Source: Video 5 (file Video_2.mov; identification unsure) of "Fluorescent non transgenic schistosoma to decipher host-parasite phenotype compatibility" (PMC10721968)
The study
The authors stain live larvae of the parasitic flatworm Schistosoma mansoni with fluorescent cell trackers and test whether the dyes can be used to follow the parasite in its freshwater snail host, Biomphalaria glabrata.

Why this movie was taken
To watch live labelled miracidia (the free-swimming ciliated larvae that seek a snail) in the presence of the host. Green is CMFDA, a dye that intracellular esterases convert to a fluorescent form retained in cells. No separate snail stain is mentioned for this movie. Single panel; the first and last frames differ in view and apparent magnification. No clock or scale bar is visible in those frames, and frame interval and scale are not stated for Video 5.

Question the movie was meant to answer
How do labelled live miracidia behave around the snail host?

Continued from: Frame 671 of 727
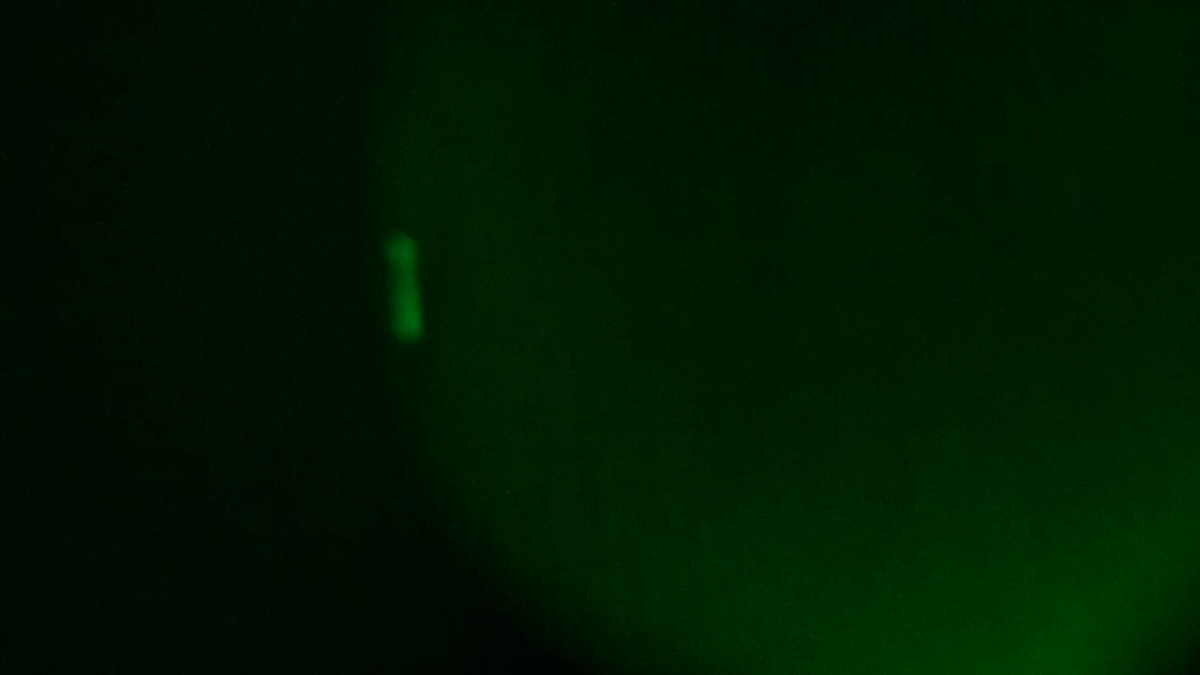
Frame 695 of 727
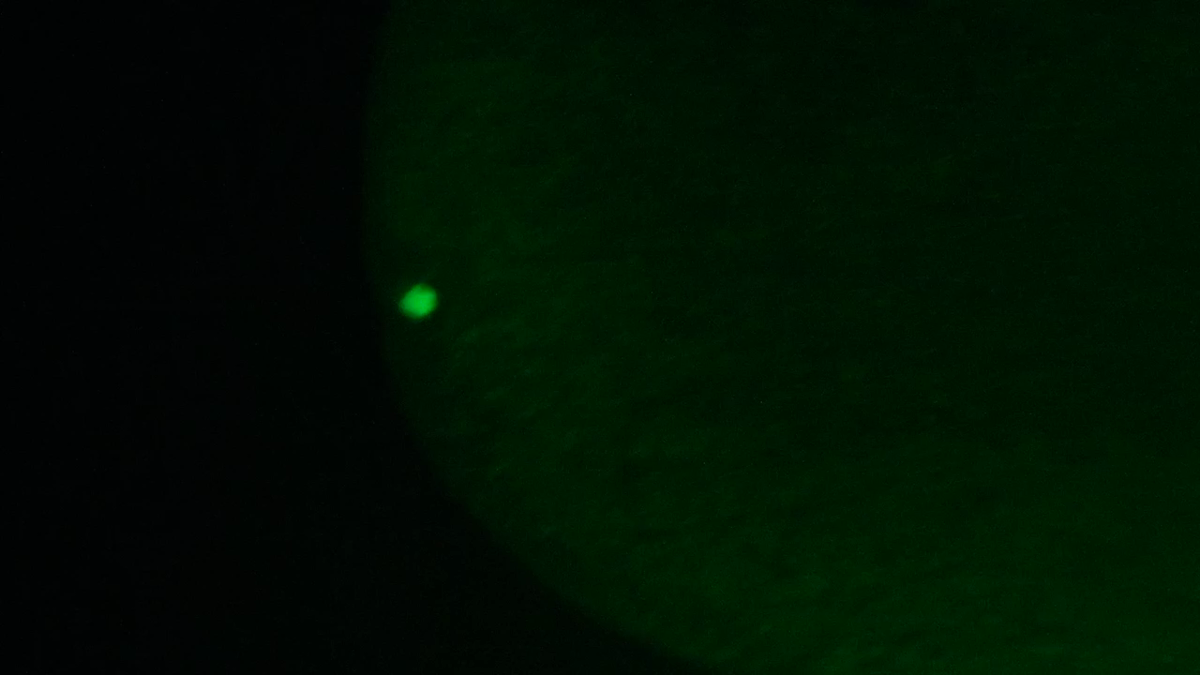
The snail's lobe jerks along its own flank, rebounds, then eases into a slow sideways drift, and the miracidium rides every phase without letting go. The larva is compact as soon as the jerk ends, then appears as a bright body with a fainter double on the rebound. That supports reading its dumbbell shape as two successive positions of one contracted larva.

The snail then probably turns or extends its lobe. The larva's flank ends near its starting place, while the concave margin and the diffuse glow beside it leave view. Lower exposure may dim the glow, but would not remove the margin.

A narrow strip of tissue now separates the larva from the sharpened margin, and the larva's centre lies farther inside than before, by about a quarter of its width. The dim zone around it also becomes narrower and fainter, as brighter speckled tissue comes to lie close to the larva. Rolling of the lobe would do both, by carrying a surface larva inward in the view and changing which tissue lies beneath it. A small inward movement cannot be excluded, but this is not good evidence of boring. The larva stays bright and crisp, with no sign of tissue covering it; entry remains unproven.

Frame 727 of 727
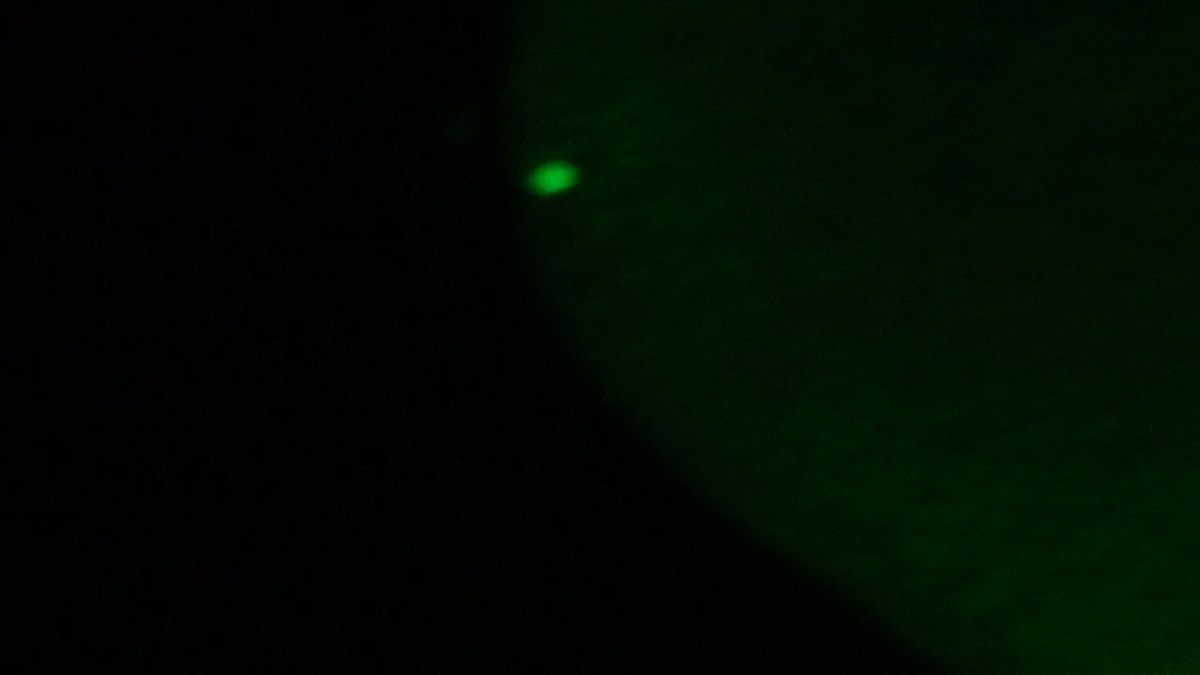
The miracidium ends the movie still holding on, carried by the snail's lobe as it moves slowly and then speeds up. The larva and the sharper stretches of margin shift by about the same amount, so the lobe travels nearly as one piece, by whole-body muscle movement or a shift of the dish or view; local contraction is not evident. The larva is nearly round while movement is slow, then becomes a short rod whose axis swings toward the changing direction of travel, as motion blur would produce.

Its centre stays about as far from the margin as before, so the strip of tissue noted earlier did not mark progressive boring. A narrow, faint dim zone remains around it. A very faint patch just outside the margin at the end may be an out-of-focus larva or debris.

Across the movie, some miracidia grip the host durably while others pass without settling. Firm attachment is well supported. The compact larva with its dim zone may be one that has already entered, as the authors' caption suggests, but the act of penetration and conversion to a sporocyst are not shown.

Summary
*Schistosoma mansoni* miracidia swim with ciliated plates, find a snail by chemical cues and grip its skin with the apical end before boring in (known from other work). In a related snail, larvae enter the head-foot, mainly near the tentacle base [PMC3458097]. Here, CMFDA retained in larval cells let individuals be followed against the host's faint, probable autofluorescence. The frame interval is unknown, so times are frame numbers; each recorded image is held for about three frames.

In frames 1–63, about a dozen larvae were visible, most grouped at one tapering part of the snail beside a tentacle-like projection. Several bent or pivoted in place, while others shifted or left. After a cut, frames 65–335 followed one larva whose rounded end stayed just inside the margin of a moving lobe while its shaft swung in the water and reversibly shortened by up to about a third. After another cut, frames 337–727 followed a compact larva, possibly a different one, that stayed fixed to the skin through repeated sweeps, turns and jerks of the host. The snail's tissue was dimmer in an arch around this larva. Other larvae crossed or passed the snail without visibly settling. Neither followed larva showed progressive sinking.

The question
The movie answers the question partly. Labelled miracidia remain motile and show at least two behaviours around the snail. Some hold on firmly: the rounded end keeps its place beside the lobe's tip (frames 81–335), and the compact larva stays close inside the same margin (frames 337–727). Others swim freely past or across the host (around frames 261, 531–545, 563–567 and 581–611). The grouping in frames 1–63 fits attraction, but no approach path or snail-free control is shown. The authors' caption for what is evidently this movie describes penetration and a lighter region around a parasite fully inside the snail. The compact larva and its dim zone fit that end state, but the act of entry is not shown and the larva's depth is not resolved. The cuts and unknown time scale prevent any larva being followed from search to entry. Without unstained larvae, normal behaviour after labelling cannot be judged.

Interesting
1. The dim zone is specific to the compact larva: in several sharp views the tissue there is about 15% dimmer than at the same depth elsewhere, and no such zone surrounds a second larva at the same margin (frames 347–353) or free larvae over the lobe (frames 527–541 and 585–593). I am confident it is real, but not of its cause. The authors suggest an immediate cellular reaction; thinned, indented or displaced skin, or a crypt already there, would look similar. Its start is not seen, and it narrows by frames 693–717, probably as the lobe rolls. Uncut imaging in depth with snail immune cells and epithelium marked would separate these.

2. The two followed larvae differ in posture: one has a projecting, swinging shaft (frames 65–335), the other is compact, much shorter but wider than free larvae (frames 337–727). These could be successive stages, with contraction accompanying entry. I have low confidence, because they may be different larvae. Following single larvae without cuts would test this.

3. The grip withstands fast host movement, most clearly in frames 385–451 and 669–695. I am confident of attachment, but not of its mechanism: suction, adhesive secretion or embedding could each hold the larva. Calibrated flow could measure detachment force, with electron microscopy of the contact site. Why other larvae pass without settling is also open; three-dimensional tracking of age-matched, stained and unstained larvae would help.

